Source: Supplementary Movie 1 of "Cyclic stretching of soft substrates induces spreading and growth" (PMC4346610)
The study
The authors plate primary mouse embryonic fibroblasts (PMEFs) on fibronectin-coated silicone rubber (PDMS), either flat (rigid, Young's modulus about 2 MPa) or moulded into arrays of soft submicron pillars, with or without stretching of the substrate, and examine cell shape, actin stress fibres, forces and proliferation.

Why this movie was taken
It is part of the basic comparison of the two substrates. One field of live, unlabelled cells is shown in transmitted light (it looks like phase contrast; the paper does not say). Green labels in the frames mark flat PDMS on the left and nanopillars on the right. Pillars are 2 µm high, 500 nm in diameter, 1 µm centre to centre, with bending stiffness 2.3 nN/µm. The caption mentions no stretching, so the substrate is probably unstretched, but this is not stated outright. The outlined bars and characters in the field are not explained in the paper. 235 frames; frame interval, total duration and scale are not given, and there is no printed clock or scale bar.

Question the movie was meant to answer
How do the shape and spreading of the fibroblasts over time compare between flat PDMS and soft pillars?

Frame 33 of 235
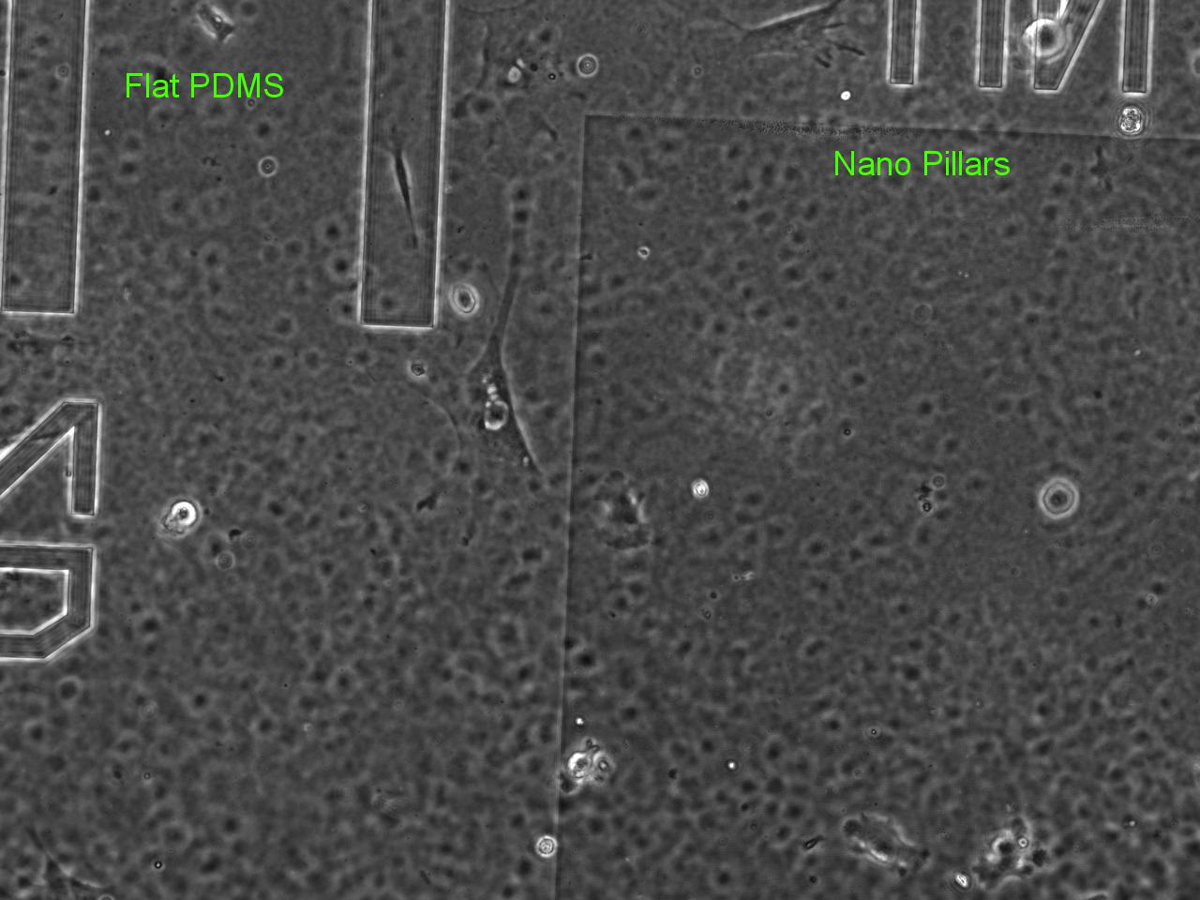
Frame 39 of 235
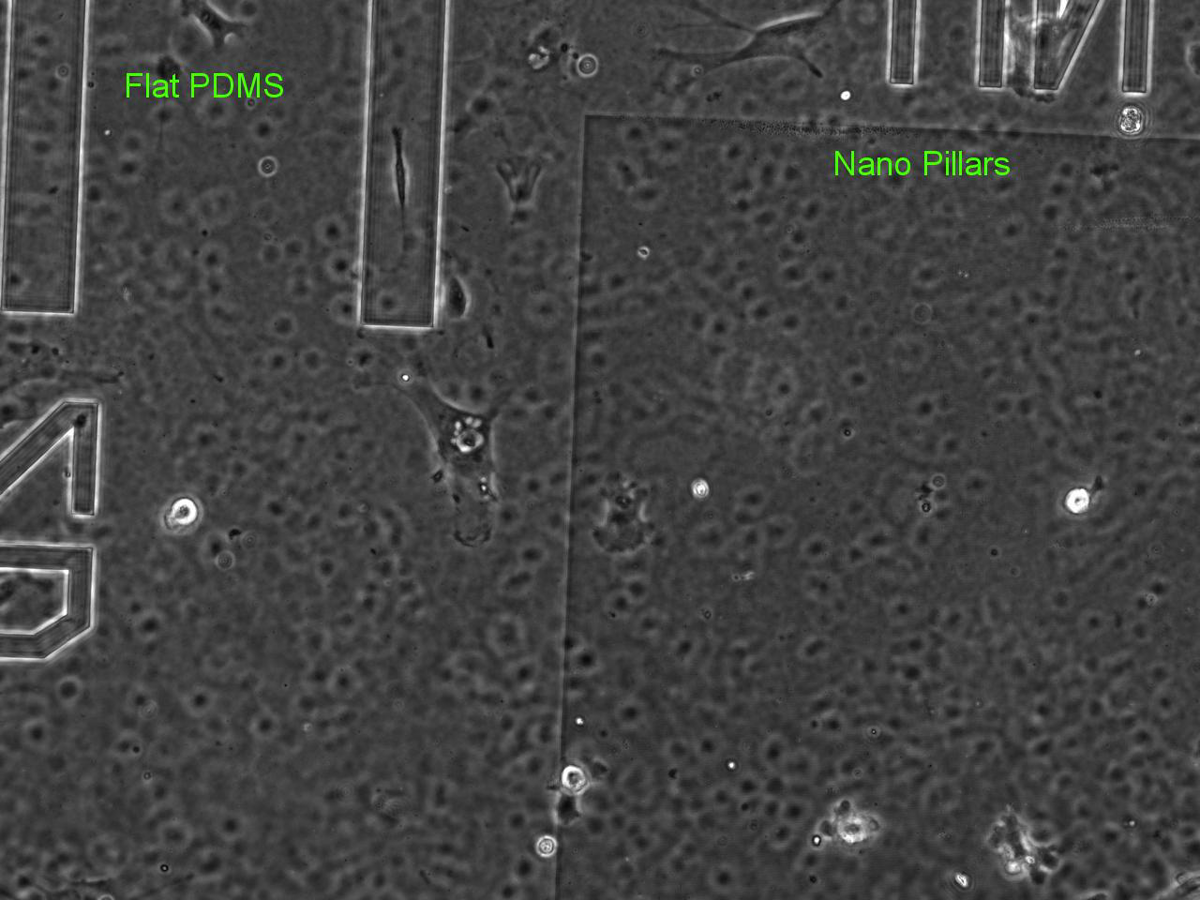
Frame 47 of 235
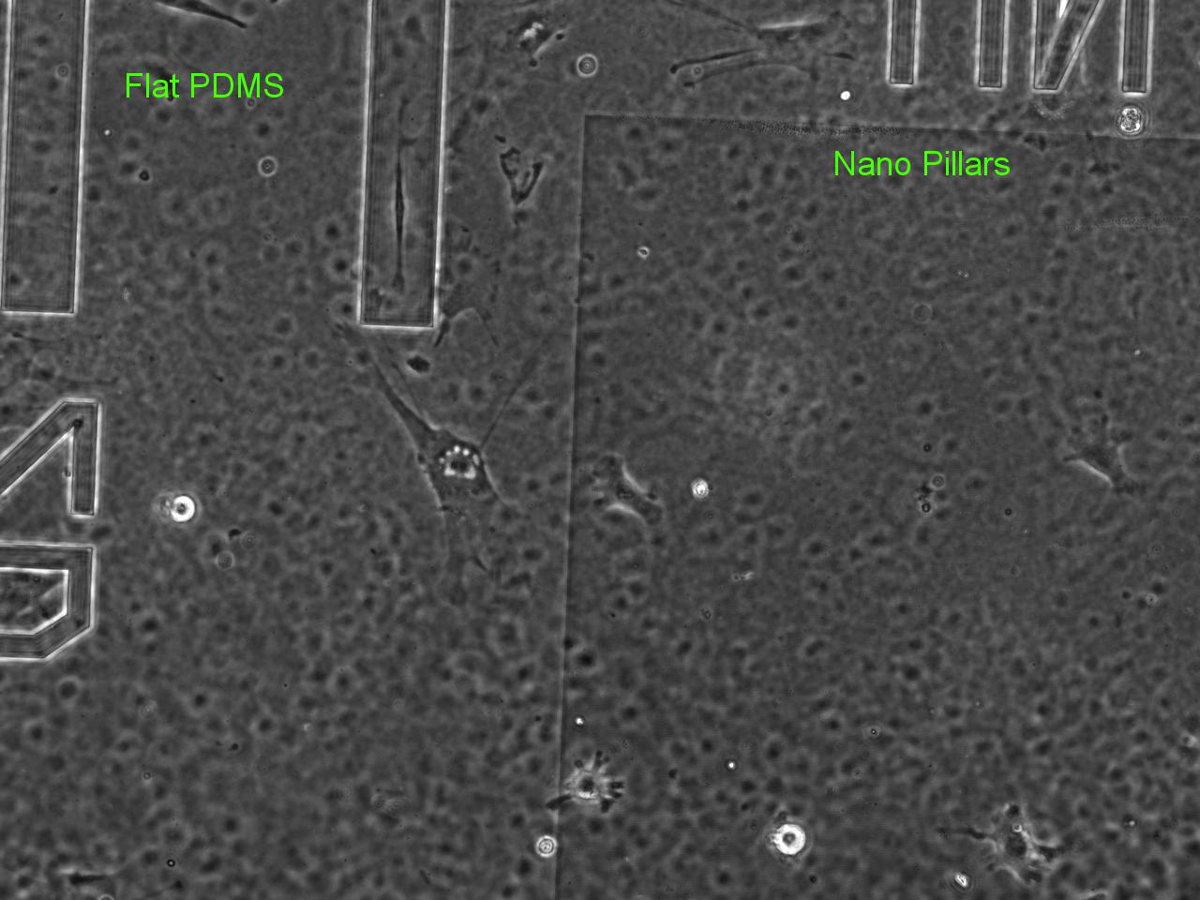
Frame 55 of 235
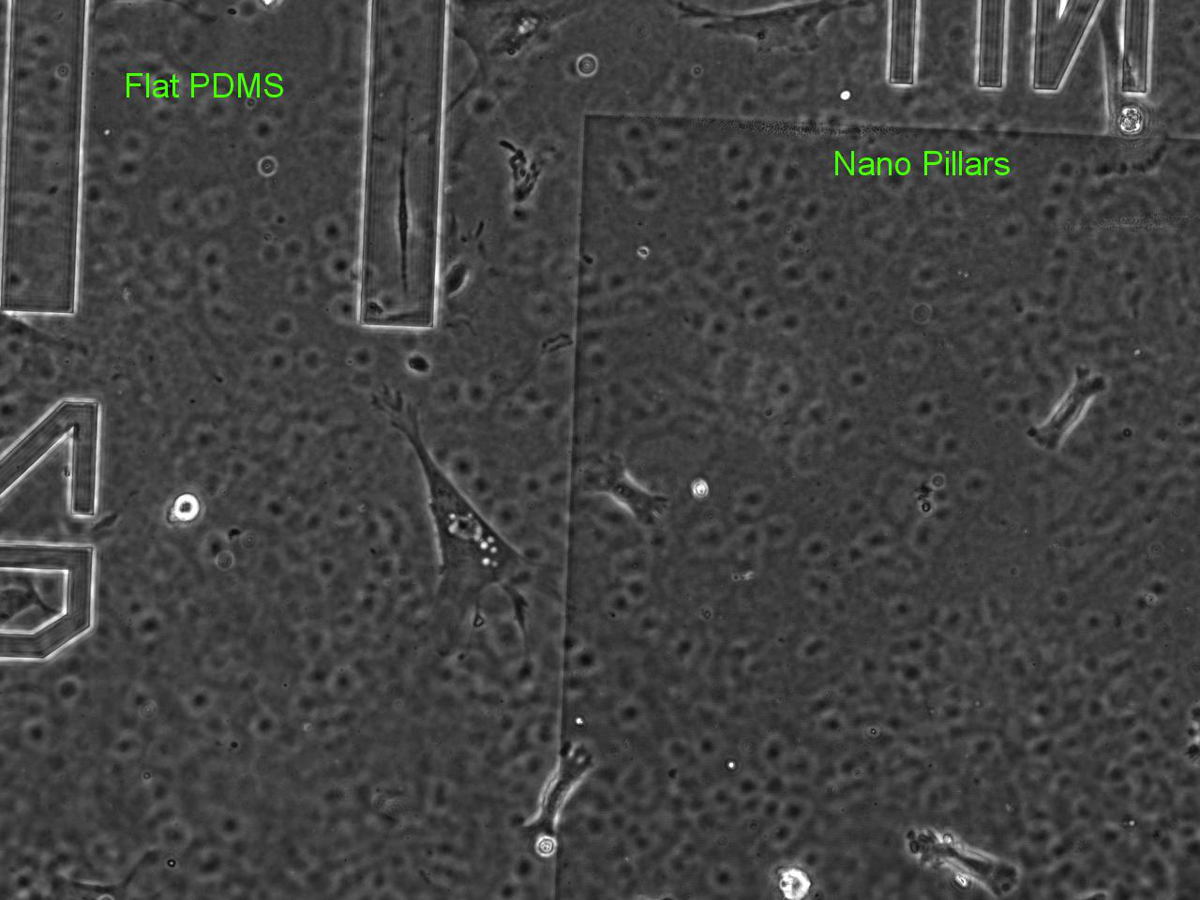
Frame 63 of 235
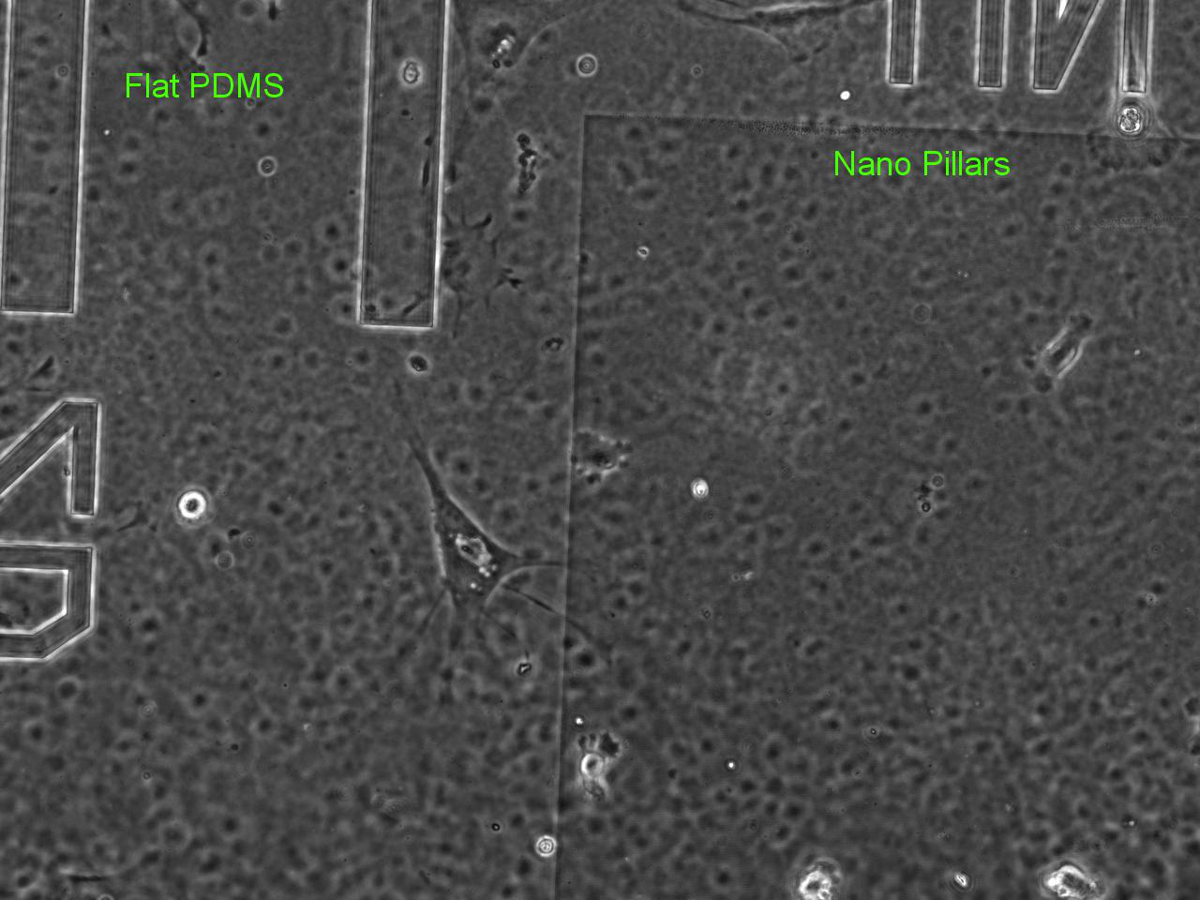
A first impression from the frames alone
Collapse acts as a polarity reset, giving run-and-reset migration on pillars. The frames repeatedly show pillar cells rounding, respreading and taking a new long axis, sometimes after moving across the array (far-right cell frames 41-70, central cell frames 152-181, former long spindle frames 228-235). Flat cells mostly reorient by exchanging processes. The background describes smaller spreading on soft pillars, but not a cycle in which polarity is erased and redrawn. If the new axis is independent of the old one, low anchorage would turn persistent fibroblast migration into a stepwise random search. The independence is inferred, not measured.

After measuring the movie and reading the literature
Cells on soft pillars snap, round and realign
On soft pillars, mouse fibroblasts repeatedly stretch out, snap toward one of their own ends as a ball (along the old line in 30 of 31 snaps) and soon spread again along a line with no detectable memory of the old one, but this does not make them travel less far or more aimlessly than neighbours on flat rubber.

What this movie cannot show comes first. Nothing is labelled, so adhesion failure and internal polarity are untested; there are no stiff pillars, so shape and softness cannot be separated; and the proposed switch from persistent to random migration is not seen. Displacement over 40 frames is similar on pillars and flat (123 and 109 px). Persistence is weak on both: flat is higher at 10-frame steps (0.25 against -0.04), pillars at 5-frame steps (0.16 against -0.01).

What is seen is striking. On soft pillars the fibroblasts lengthen, snap into a bright ball, spread and lengthen again. The reader's examples are real. An automatic count gives 45 roundings in 520 spread cell-frames on pillars and none in 740 on flat rubber in the same field; flat tracks are fragmentary, so none means rare.

The collapse is directional. The body starts near mid-cell and lands four-fifths of the way to one end, along the old axis in 30 of 31 checked events. The simplest inference is that one end loses hold and the contracted cell recoils to the other. Low forces on unstretched soft pillars (Fig 3c) fit.

The next axis shows no detectable memory: 9 of 31 lie within 30 degrees of the old one, close to the 10 expected by chance, while the axis within one spreading cycle is stable at 0.75. Two cells supply 12 of these 31 events. The needed test is time-matched. At 3-5 frames apart, axis agreement is -0.18 across a rounding and 0.70 without one, lower after rounding in 8 of 9 tracks (p=0.008). At 6-8 frames it is lower in only 5 of 7 (p=0.58), because pillar cells lose their axis anyway, reaching 0.10 by 9-11 frames. The most elongated cells keep some memory (0.31). So collapse hastens a loss that pillars cause in any case. Flat cells hold about 0.76 after 15 frames. A lean toward perpendicular re-spreading is not established (p=0.06 and 0.27), and successive recoils share no heading (cosine -0.08, n=17). Recoil makes up 19% of path.

The paper uses this movie for poor spreading; its four figures and the supplement examined contain no cycling, recoil or axis analysis. The nearest precedent opened is slingshot migration in deformable fibres (PMC6414652), so stretch, failure and one-sided recoil are known. What is left is the measured axis memory across each recoil on an isotropic soft surface, from one field with 14 tracks and unknown frame interval.

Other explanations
1. Division or death. Against: one body before and after, no daughters in the inspected sequences, repeated roundings 6-10 frames apart in one cell. Below 3% as the general cause.
2. Segmentation or identity swaps. For: some automatic events were mergers (L 98, 129, 133) and were excluded; most flat 'events' were segmentation flicker. Against: 31 events checked by montage; same-cycle agreement 0.75. 5%.
3. Axes on pillars wander whether or not the cell collapses. For: no-collapse memory 0.37 at 6-8 and 0.10 at 9-11 frames; within-track contrast p=0.58 at 6-8, p=0.11 pooled. Against: 8 of 9 tracks at 3-5 frames. 30% that it explains most of the effect.
4. Perpendicular rather than random re-spreading. For: 16 of 31 above 60 deg. Against: shuffle p=0.06, per-cell p=0.27, chosen subset. 15%.
5. Lattice guidance. Against: 4-fold resultants 0.19 and 0.18, n=31. 5%.
6. Topography or reduced contact area rather than softness. Cannot be separated without stiff pillars. 25%.
7. Imposed stretch. Cells are not synchronised, intervals vary (CV 0.73), caption mentions none. 3%.

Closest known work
Nearest: PMC6414652 (opened, passages), slingshot migration. Same: slow stretch, sudden failure of one end, body thrown along the axis; bidirectional cells recoil either way; compliance dependence. Differs: fibrous matrices with elastic matrix recoil; passages read do not measure the axis before versus after. Left as new: axis memory measured across each recoil on an isotropic pillar surface.
PMC11062138 (opened, passages), review of 1D lanes: end oscillations, stick-slip, spontaneous reversals, citing Hennig 2020 (not opened). Differs: lane fixes the axis.
PMC7614879 (opened, passages): retraction fibres give dividing cells memory of their footprint; RasV12 severs them. Differs: mitosis.
PMC10165398 (opened, passages): partial de-adhesion drives active interphase rounding. Differs: enzyme-induced, no cycling or axis.
PMC5039689 (abstract only): keratocyte persistence rises with rigidity; no collapse cycle.
PMC10881163 (abstract only): fibroblasts move discontinuously with abrupt tail retraction.

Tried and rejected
Perpendicular re-spreading: shuffle p=0.06, per-cell p=0.27; not claimed.
Regular clock: pooled interval CV 0.73; rejected.
Recoil side set by where the body already leans: body centred (0.03), on the landing side in 58%; not predicted.
Complete versus partial rounding as gate for memory: -0.27 (n=18) versus -0.23 (n=13); no difference.
Recoil as main motor: 9% of frames, 19% of path; a contributor only.
Persistent flat versus random pillar movement: similar distance; the sign of the persistence difference depends on step size; not shown.
Rounding-specific axis loss at 6-8 frames: 5 of 7 tracks, p=0.58; not shown.
Flat 'collapse' events of the length detector: mostly segmentation flicker; not used as a control for rounding.

